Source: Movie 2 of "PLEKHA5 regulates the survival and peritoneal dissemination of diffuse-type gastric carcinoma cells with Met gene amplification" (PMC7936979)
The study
The authors work with human diffuse-type gastric carcinoma cell lines, some of which carry extra copies of the gene for the receptor tyrosine kinase Met. They look for proteins that are tyrosine-phosphorylated downstream of Met, lower Met or one such protein, PLEKHA5, with siRNA, and examine how the cells behave.

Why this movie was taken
It is one of three matching live-cell movies of 58As9 cells (a line with Met gene amplification), transfected with control, Met or PLEKHA5 siRNA. This one is the Met siRNA condition. Cells were transfected for 2 days, then labelled and filmed in an IncuCyte system with a 10x objective. Left panel: phase contrast. Right panel: fluorescence. Red is a nuclear label (NucLight Red BacMam); green is an Annexin V reagent, used as a marker of cells undergoing apoptosis. One frame per hour for 72 h, played at 10 frames per second. No clock or scale bar is visible in the first and last frames.

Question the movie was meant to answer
After Met siRNA, do the number, shape and Annexin V labelling of the cells change over three days, and if so, when and in which cells?

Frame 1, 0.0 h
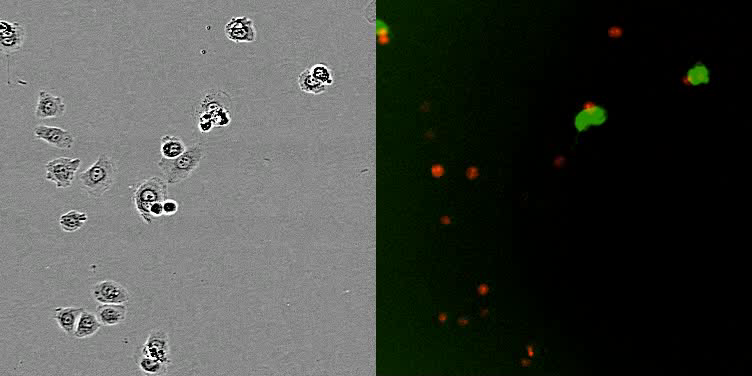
These are 58As9 gastric carcinoma cells, whose amplified MET gene [PMC8430696] typically yields abundant receptor that can signal with little or no ligand. In another Met-amplified gastric line, blocking Met lowers ERK and Akt phosphorylation [PMC7796274], pathways that sustain growth and restrain apoptosis, so cells can become dependent on the receptor. The siRNA destroys Met mRNA, while existing receptor must turn over; after two days Met is probably already low, though this movie does not measure it. Annexin V reports phosphatidylserine, normally kept on the inner membrane leaflet and exposed during apoptosis; it can also enter cells whose membranes have ruptured.

The population is sparse but mostly alive: roughly twenty cells lie singly or in small groups, most flattened and attached with discernible nuclei and no Annexin V. Death is already present in a minority, because three sites, including a clump of compact bodies against a spread cell, bind Annexin V strongly. At the lower edge, ragged dark bodies with a small, condensed NucLight signal lie on spread cells without Annexin V, possibly an older corpse that has lost its label. Two compact, rounded bodies beside another spread cell are also unlabelled, so rounding alone does not establish apoptosis. NucLight varies from bright to undetectable, probably reflecting uneven BacMam delivery and expression, so labelled nuclei undercount cells. Whether the early deaths reflect Met loss or transfection stress cannot yet be told.

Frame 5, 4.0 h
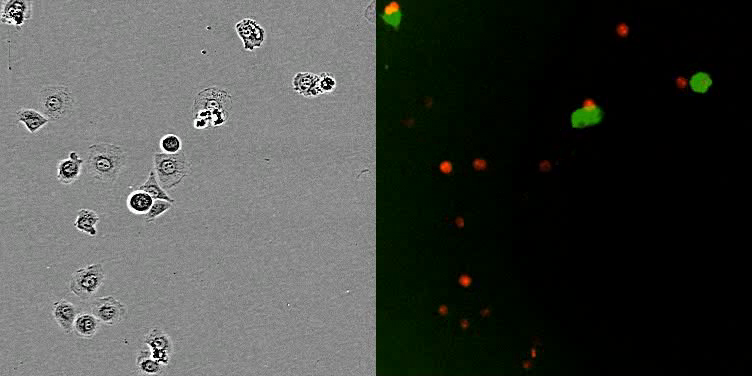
Over these four hours no new cell visibly commits to apoptosis: Annexin V stays confined to the three sites marked at the start. At two of them, a neighbouring cell keeps a compact, NucLight-positive nucleus beside the dead material. One shifts position relative to its labelled body until the two lie side by side, so the dying and living cells are probably distinct.

The two compact, unlabelled bodies noted earlier beside a spread cell now look like living cells, probably daughters of a recent division: within two hours they flatten into small, angular, attached cells. Their larger neighbour does the reverse, rounding up by 1 h and staying round, without Annexin V, at 4 h. It may be entering mitosis, with a slow passage if so, or losing adhesion; only its outcome can tell. Other cells still crawl and reshape, extending and retracting their edges, so adhesion and actin-driven motility persist despite Met siRNA treatment.

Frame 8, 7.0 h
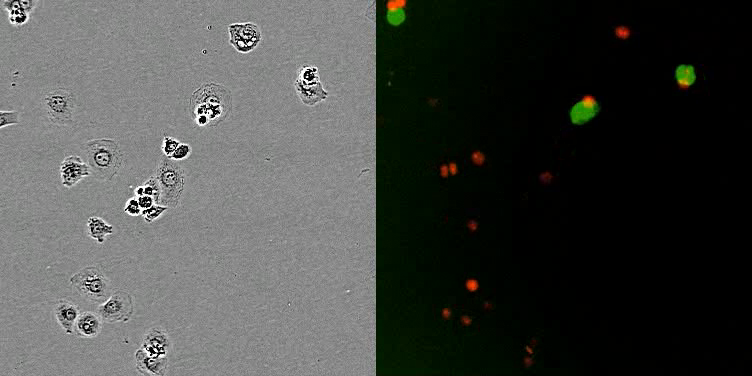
Some of these cells still enter mitosis after more than two days of Met siRNA, but not all complete it. The clearest case is a NucLight-bright cell that rounds up by 5 h and pulls apart into two blebbing bodies with separate, smaller nuclei at 6 h; by 7 h a single outline again encloses both nuclei, side by side. Its chromosomes segregated, but the two halves probably failed to part, leaving one binucleate cell. A second cell, already round at 4 h, stays round until 6 h and is two separate bodies at 7 h, a slower but apparently complete division. Residual Met or other growth signals may suffice to sustain this cycling.

The large round cell flagged earlier ended differently: it elongates at 5 h, then breaks into a cluster of blebs and several compact bodies by 6 h. This could be an aborted or multipolar division with vigorous blebbing, or death during or just after mitosis; no Annexin V has yet appeared.

Annexin V remains at the same three sites. Beside one, the living cell has crawled against the dead body, so their overlapping signals need not mean its nucleus is dying. A spindle-shaped cell is migrating out of view, a loss that is not death.

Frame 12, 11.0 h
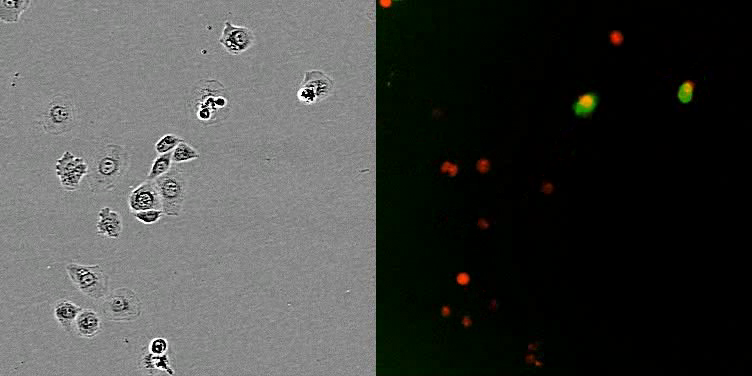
The large cell that broke into blebs has not died, which settles the question left open at 7 h: its cluster resolves into one smooth, round cell at 8 h, which flattens and shows a nuclear region by 11 h, without Annexin V. The same two small neighbours lie beside it before and after, so no daughters were produced. About five hours rounded up ended in failed division, probably leaving one enlarged cell with doubled DNA. The NucLight-bright cell tells the same story: it is still a single spread cell with two touching nuclei. The slow divider's two daughters have spread as separate cells, so that mitosis succeeded.

No new cell exposes detectable phosphatidylserine. Near the lower edge, a cell abruptly retracts and blebs at 10 h and is a round body at 11 h, which could be mitosis or early apoptosis before Annexin V binds. The ragged mass next to it is the compact debris it already carried, not a daughter.

The central Annexin V-positive clump is shrinking and overlaps NucLight more, probably as dead remains compact on, or are engulfed by, the spread cell. Beside the right-hand corpse, the living cell still moves, shifting around or carrying it. The third labelled body leaves view rather than being visibly cleared.

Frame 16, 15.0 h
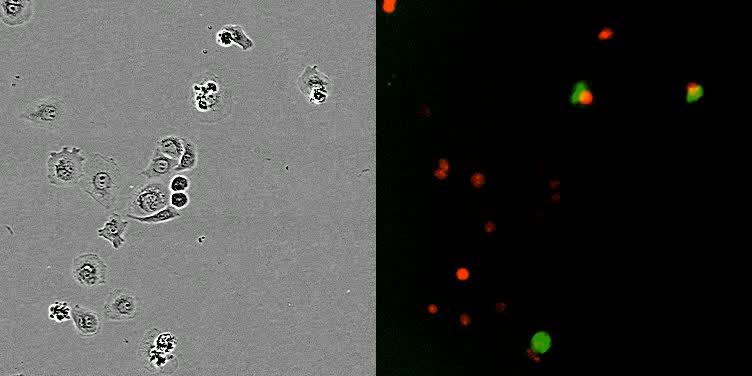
Met siRNA-treated cells still divide, but death now begins in cells that were alive earlier. The cell that retracted near the lower edge was entering apoptosis: its round body binds Annexin V weakly at 12 h and strongly from 13 h, two to three hours after blebbing. The NucLight bodies beside it are a living neighbour's nucleus and the older compact remains, both separate from it before it collapsed, so they are not evidence of a daughter.

In the central group, a spread cell rounds at 14 h and becomes two NucLight-positive daughters at 15 h. The upper NucLight-bright cell divides at 13 h, but its progeny draw together and bleb at 14 h, leaving a compact body against an elongated, attached cell. One of the lower-left pair also shatters into blebs at 15 h. Neither shows Annexin V yet, so their fate is open.

At both old sites, living nuclei shift relative to the corpses, so the greater overlap noted at 11 h was not progressive. The left-hand cell spreads further around the two nuclei it kept when its division failed to separate them, and shows no sign of dying from it.

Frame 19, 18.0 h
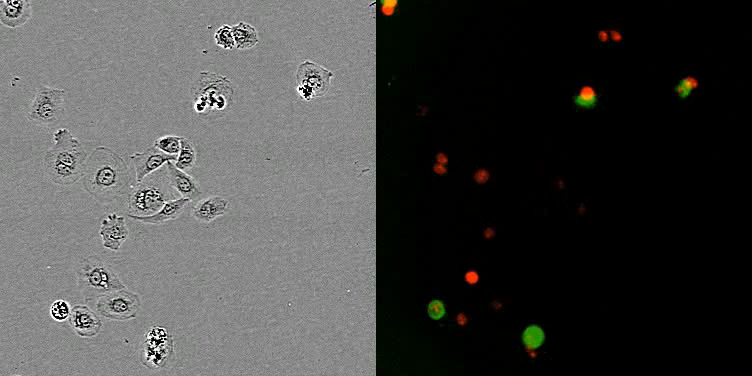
The lower-left cell that shattered into blebs at 15 h is now clearly apoptotic, and its sequence is unusually readable. Its compact nucleus breaks up or disperses by 16 h as the cell draws into a round body, then Annexin V appears faintly at 17 h and brightens into a rim at 18 h. The rim around nuclear fragments fits phosphatidylserine exposed on a largely intact surface, probably after caspase activation. Its neighbour stays attached and unlabelled, so death strikes cells individually.

Blebbing does not predict death everywhere: the upper cell's progeny resolve into two similar NucLight-positive nuclei by 17 h, and the compact one starts to loosen at 18 h, still without Annexin V. The central daughters flatten within an hour and move apart, so that division succeeded. The left-hand cell keeps two adjacent nuclei, consistent with being binucleate.

New Annexin V at the upper-left corner is cut off by the edge, so its source is unclear.

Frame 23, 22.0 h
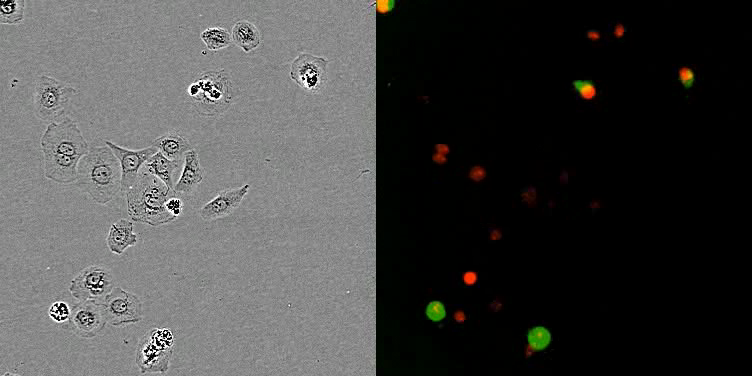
Death remains sporadic while most of these Met siRNA-treated cells stay attached and motile. The newest possible casualty is the slender cell wrapped along the large central cell: still elongated at 21 h, it is gone at 22 h, with a compact cluster of blebs at that spot. No Annexin V marks it yet; apoptosis is plausible, but blebbing during division remains possible.

In the lower-left apoptotic cell, the Annexin V rim fills into an almost uniform disc from 19 h, with NucLight remnants persisting inside. This probably reflects more phosphatidylserine exposure or reagent entering through a leaky membrane; these images cannot separate them.

The upper daughters separate and flatten, confirming recovery from blebbing. A neighbour of the central group stretches into a polarised spindle, so motility persists. The left-hand cell remains binucleate: one continuous margin surrounds it, and the line between its nuclei is where they press together. The central living nucleus slides under its corpse and out again, leaving the two distinct.

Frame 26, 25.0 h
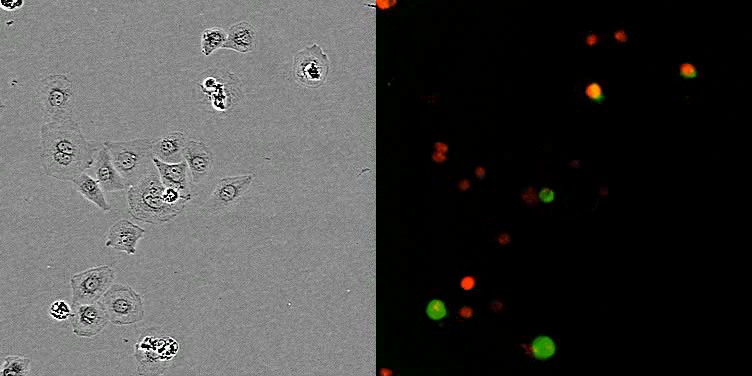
Death and division now run side by side among these Met siRNA-treated cells. The slender cell that collapsed at 22 h is apoptotic: it condenses into a compact body at 23 h, still unlabelled, then binds Annexin V at 24 h and more strongly at 25 h. That two-hour lag from blebbing matches the earlier deaths, as expected if contraction and blebbing precede detectable phosphatidylserine. The large cell it lies on stays spread, with its faint nucleus separate from the corpse, so that cell is not the one dying.

The broad cell left of the central group completes mitosis quickly. It rounds at 23 h, holds two round daughters with separate NucLight nuclei at 24 h, and by 25 h both have flattened and elongated without Annexin V. Cell-cycle progression and re-adhesion therefore continue a day into filming.

At the right-hand site, the corpse moves off the living nucleus and back. A cell entering at the lower-left corner raises the count without division.

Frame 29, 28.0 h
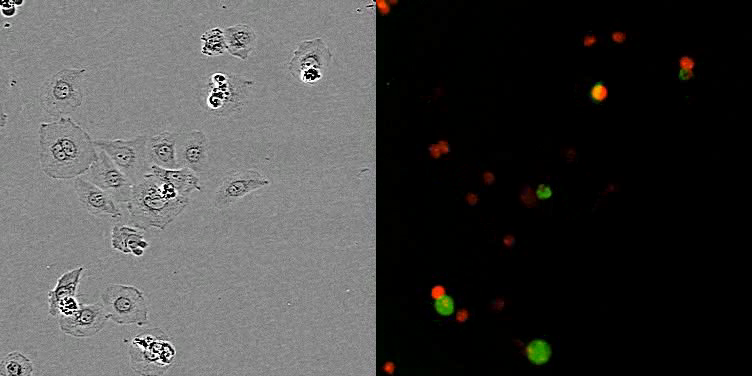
No new cell in full view binds Annexin V over these three hours, so death remains intermittent. The best candidate for change is the cell below the central group: its edge draws in and ruffles from 26 h, and by 28 h it carries compact lobes on one side. Its NucLight nucleus stays single and unfragmented, so this could be early apoptotic blebbing, vigorous ruffling or mitotic onset.

The large left-hand cell keeps one continuous outline around its two nuclei, which turn against each other and look lobed. Its failed separation at 6–7 h explains them, and the cell remains well spread, so an extra genome has not been lethal over the following day.

The recent daughters keep spreading beside the central group. The NucLight-bright cell at lower left narrows and crawls against the apoptotic body, which shifts with it. Their signals now touch but stay distinct, indicating contact, possibly dragging or early engulfment, rather than death of that nucleus.

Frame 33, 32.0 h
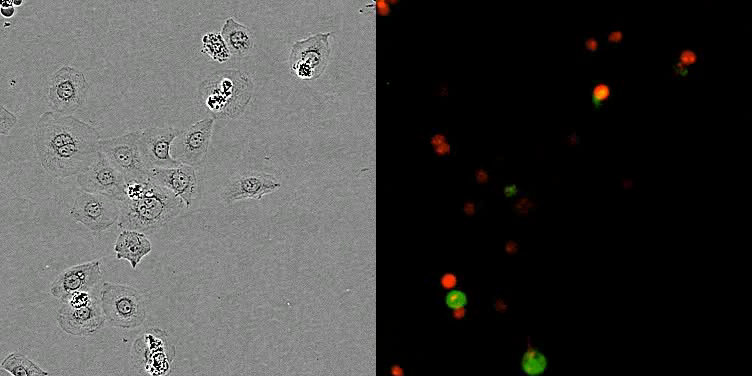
No new Annexin V-positive cell appears over these four hours, and no division is evident, so the population mostly spreads and crawls. The cell below the central group was not dying: its compact lobes shrink at 29 h and are largely withdrawn by 30 h, leaving a small, spiky, attached cell with one intact nucleus. Reversible blebbing or ruffling, probably from uneven actomyosin contraction, fits better than apoptosis or mitosis. The compact upper daughter also loosens at 29–31 h, then looks tighter and rougher at 32 h, still unlabelled, so its adhesion remains unstable.

The central apoptotic body is carried across the large cell, and its Annexin V signal shrinks and dims steadily. It is probably fragmenting or being engulfed and degraded by neighbours, though shedding or reagent loss could contribute. The right-hand corpse also fades, while its companion nucleus stays intact. By contrast, the lower-left corpse remains strongly labelled as it is shifted between two living cells. Counting Annexin V sites at one moment may therefore miss earlier deaths.

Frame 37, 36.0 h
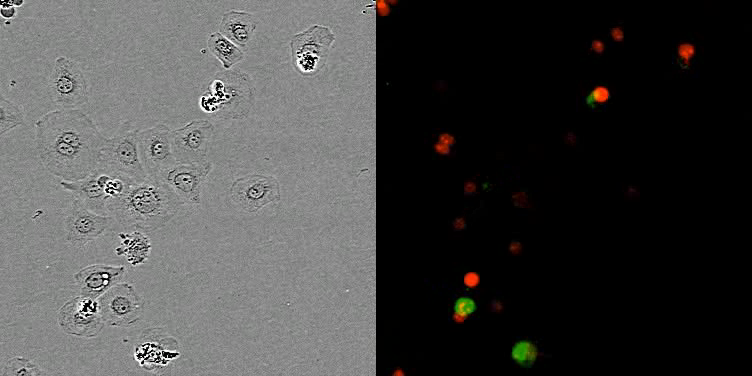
No new cell binds Annexin V and none divides, but the cell below the central group is in trouble again. Its edge roughens at 33 h, lobes gather on one side at 34–35 h, and by 36 h blebs surround it. Its NucLight nucleus is still single, so this second bout could be early apoptosis or another reversible surge of actomyosin contraction; on the lag seen before, Annexin V should appear within about two to three hours if it is apoptosis.

The compact upper daughter goes the other way, spreading from 33 h and staying attached, so its unstable adhesion was not fatal.

The central corpse's Annexin V fades to specks although its compact bodies persist, shifting toward a left-hand neighbour. Lost or quenched label, perhaps after engulfment, therefore precedes loss of the remains. At lower left, the NucLight-bright cell crawls off intact, leaving the labelled corpse against the lower cell.

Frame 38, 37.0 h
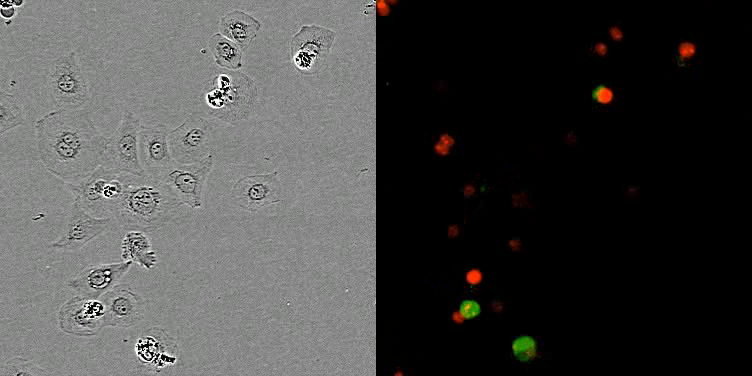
The blebbing cell below the central group has not died within this hour. The blebs that ringed it at 36 h have drawn into a fan of lobes on one side, while the opposite margin is smoother. Its NucLight nucleus is still single, though slightly irregular, and no Annexin V has appeared. This redistribution suggests that its cortex is still actively contracting and remodelling, probably through actomyosin. It favours another unstable bout of ruffling or blebbing, but apoptosis remains possible because the one hour since full blebbing is shorter than the earlier lag to Annexin V.

Elsewhere the living cells keep crawling. A cell at the lower left of the central group stretches into a spindle and its nucleus moves with it, and the NucLight-bright cell extends a pointed end up to the blebbing cell. The lower-left corpse separates slightly from its neighbour's intact nucleus, again showing these are different cells. No new cell dies or divides.

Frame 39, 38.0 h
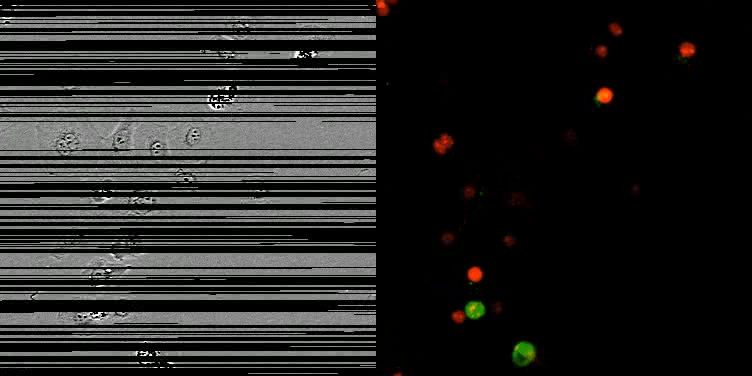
No cell newly exposes detectable phosphatidylserine in this hour, and no NucLight nucleus visibly divides or fragments. Missing strips in the phase image hide most cell outlines, so blebbing, spreading and division in unlabelled cells cannot be judged here.

The troubled cell below the central group still has one faint, compact NucLight nucleus and no Annexin V, two hours after blebs surrounded it. Earlier deaths took about two to three hours from blebbing to label, so this leans a little further toward a reversible contractile bout without excluding apoptosis.

The living cell at the upper central site keeps a round, intact nucleus, while its corpse's Annexin V shrinks to a small patch at the nuclear edge. Given their repeated sliding, the nucleus has probably moved over the corpse rather than the corpse being suddenly degraded. At lower left, the labelled corpse moves further from its neighbour's intact nucleus, again separating dead from living cell.

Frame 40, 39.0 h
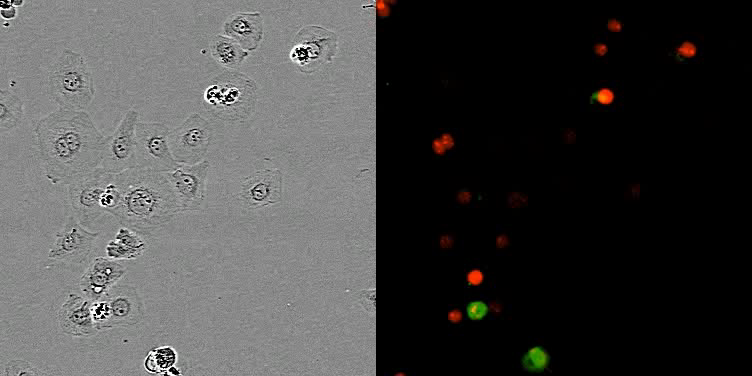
These Met siRNA-treated cells add no new Annexin V-positive cell, and no division is visibly complete since 37 h. With outlines readable again, most are still flat and attached with intact nuclei, so the hidden interval at 38 h concealed no collapse of the population. One exception is the spread cell carrying the lower-edge corpse: it has drawn into a compact, rounded body against the corpse, so it is entering mitosis or losing adhesion.

The cell below the central group remains contracted into compact lobes, its one faint NucLight nucleus unbroken. Three hours after blebs surrounded it, it has reached the upper end of the earlier lag to Annexin V, which favours a prolonged contractile or poorly adhesive state. Because it has not respread, slow apoptosis remains possible, and my lean toward reversibility at 38 h is still unproven.

At the upper central site, Annexin V re-emerges beside the round nucleus, supporting relative sliding rather than sudden degradation of the corpse. The remains of the slender cell keep their compact bodies but almost no label, while the lower-left corpse stays bright between two living neighbours. Loss of label therefore proceeds very unevenly among corpses.

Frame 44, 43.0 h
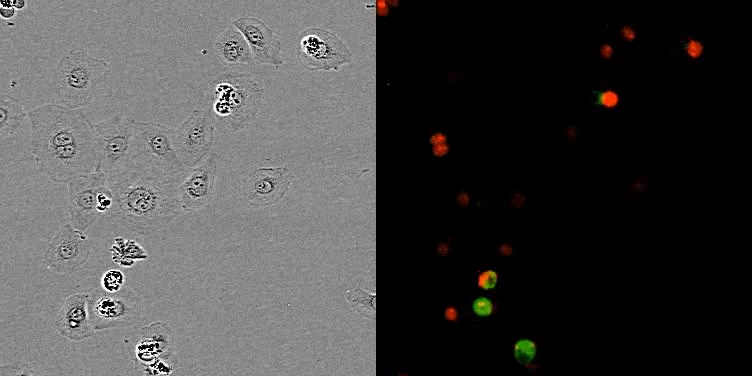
The NucLight-bright cell, until now a motile survivor, dies within about three hours, the first new death in full view since 24–25 h. It is still flat and attached at 40 h, then rounds into lobed, compact bodies at 41 h as its nucleus becomes a small, dense oval. By 42 h the nucleus has lost about 40% of its area, and at 43 h Annexin V covers one side while NucLight forms an irregular cap opposite. This fits apoptosis, with contraction and chromatin condensation preceding phosphatidylserine exposure by about two hours. The oval at 41 h could be a metaphase plate, so death during mitosis is possible, but no separated daughters appear.

Its blebbing neighbour keeps one intact nucleus and no Annexin V seven hours after blebs surrounded it, making ordinary apoptosis less likely; prolonged contraction with poor adhesion fits better. The cell that rounded beneath the lower-edge corpse is spreading again at 43 h without Annexin V of its own that can be distinguished, so it may have divided. The left-hand binucleate cell turns its nuclei without dividing. Most other cells stay spread, so death remains sporadic.

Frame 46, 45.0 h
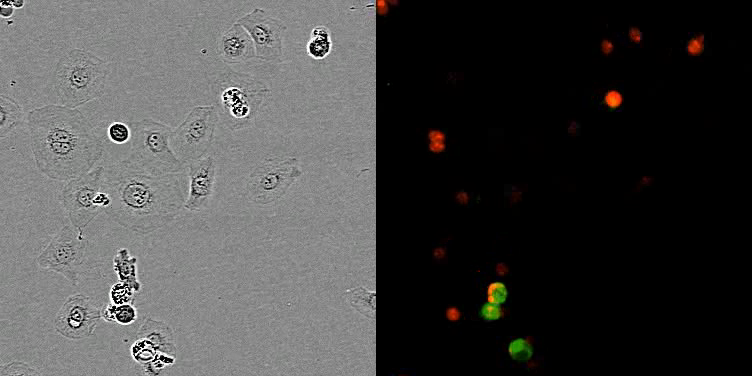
Three more attached cells round up within two hours, without Annexin V, so contraction is now more widespread but cannot yet be called death. The cell beside the left-hand multinucleate cell is flat at 44 h and a smooth sphere at 45 h, probably entering mitosis; it has no detectable NucLight to reveal its chromosomes. The lower-left cell carrying the old corpse contracts by 44 h into a body beside it. The living cell at the right-hand site retracts its skirt at 44 h and is compact at 45 h, its NucLight nucleus irregular. Either of these two could be dividing or in early apoptosis.

The NucLight-bright cell's death advances: Annexin V spreads over its nuclear cap, and a small NucLight piece stands apart by 45 h, which supports apoptosis with nuclear fragmentation.

Its blebbing neighbour remains lobed, with one faint nucleus and no Annexin V after nine hours, so prolonged contraction still fits better than ordinary apoptosis.

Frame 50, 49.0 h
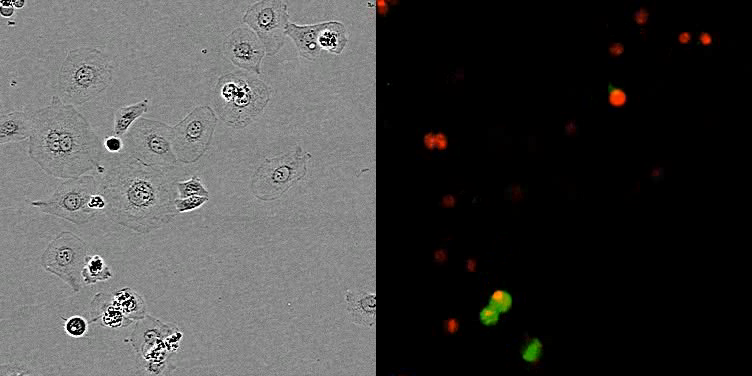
A burst of mitosis, rather than death, explains most of the rounding seen at 45 h, so the cell cycle still runs after about four days of Met siRNA. The right-hand cell resolves into two NucLight nuclei at 46 h and its progeny reattach, one still lobed at 49 h. The sphere beside the multinucleate cell splits at 47 h; by 49 h one daughter has spread but the other is small, dense and possibly failing, without Annexin V. Beside the large central cell, another rounds with a probable metaphase plate at 47 h and gives two flattening daughters by 49 h. The lower-left cell has just rounded around a bar-like NucLight signal, probably metaphase.

The chronic blebber was still able to attempt division: it becomes a sphere at 47 h and two bodies with split NucLight at 48 h, but one lobed cell with one visible nuclear signal at 49 h, suggesting failed cytokinesis or overlapping daughters. The cell beneath the paired corpses re-spreads. No new Annexin V-positive cell appears; the patch at the upper central site is the old corpse re-emerging.

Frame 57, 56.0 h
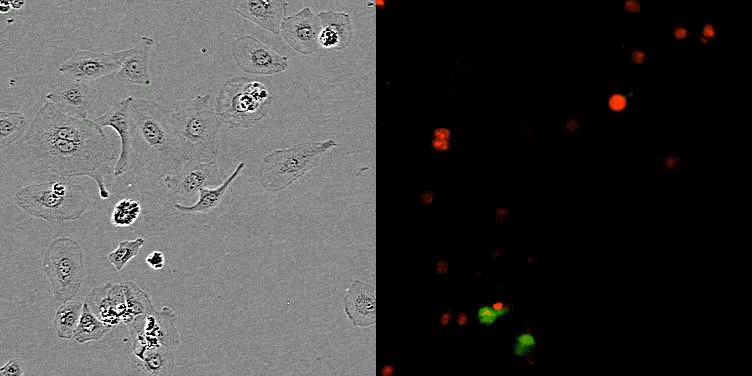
Mitosis again outpaces death: Met siRNA-treated cells complete further divisions, and none in full view newly binds Annexin V. The lower-left metaphase cell separates its NucLight by 51 h and its daughters reattach by 52 h. The upper-left cell rounds at 52 h, is two bodies at 54 h and two flat cells by 55 h. Beneath the paired corpses, two spread cells meet at a visible boundary by 56 h, so the rounding there at 44–45 h was probably also a mitosis. The small, dense daughter I suspected of failing spread by 50 h and later became a spindle, so compactness was only slow re-adhesion.

The chronic blebber's progeny stay stacked, a dense body on an attached cell, draw into one blebbing cluster at 54 h, and part at 55 h, each with dim NucLight. These are probably the two products of the division seen at 48 h, separating late. The large central cell, itself the product of the failed division at 6–8 h, collapses from fully spread to a blebbing cluster within the last hour: mitosis or early apoptosis.

The NucLight-bright corpse's Annexin V disc shrinks abruptly at 52 h as its nuclear signal spreads irregularly, then leaves a dense fragment. Rupture or breakup is likelier than gradual fading, while the adjoining older corpse stays labelled.

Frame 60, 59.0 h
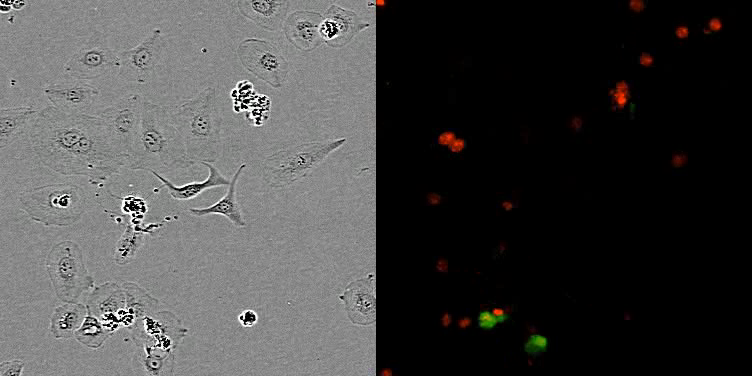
The upper central cell, long intact beside its corpse, now enters mitosis or death. It pulls in its skirt and becomes a sphere by 58 h, with NucLight spread through a larger round body, then erupts into many lobes at 59 h as its NucLight becomes ragged and patchy. Apoptotic blebbing with nuclear breakup is plausible, but an irregular, blebbing mitosis is not excluded; the weak Annexin V beside it is probably the old corpse.

The collapsed large central cell shows no sign of two daughters. It strands long, branching processes at 57 h, one of which reaches the chronic blebber's attached product at 58 h; they become beaded by 59 h, while its NucLight condenses from a large, faint disc to a small signal about three times brighter. This favours apoptosis over mitosis, although three hours have passed without Annexin V.

The chronic blebber's dense product drifts steadily away from its attached partner, round and unlabelled, so its adhesion is weak and its fate open. The left-hand cell keeps two paired nuclei, and neighbours stretch into spindles, so motility persists.

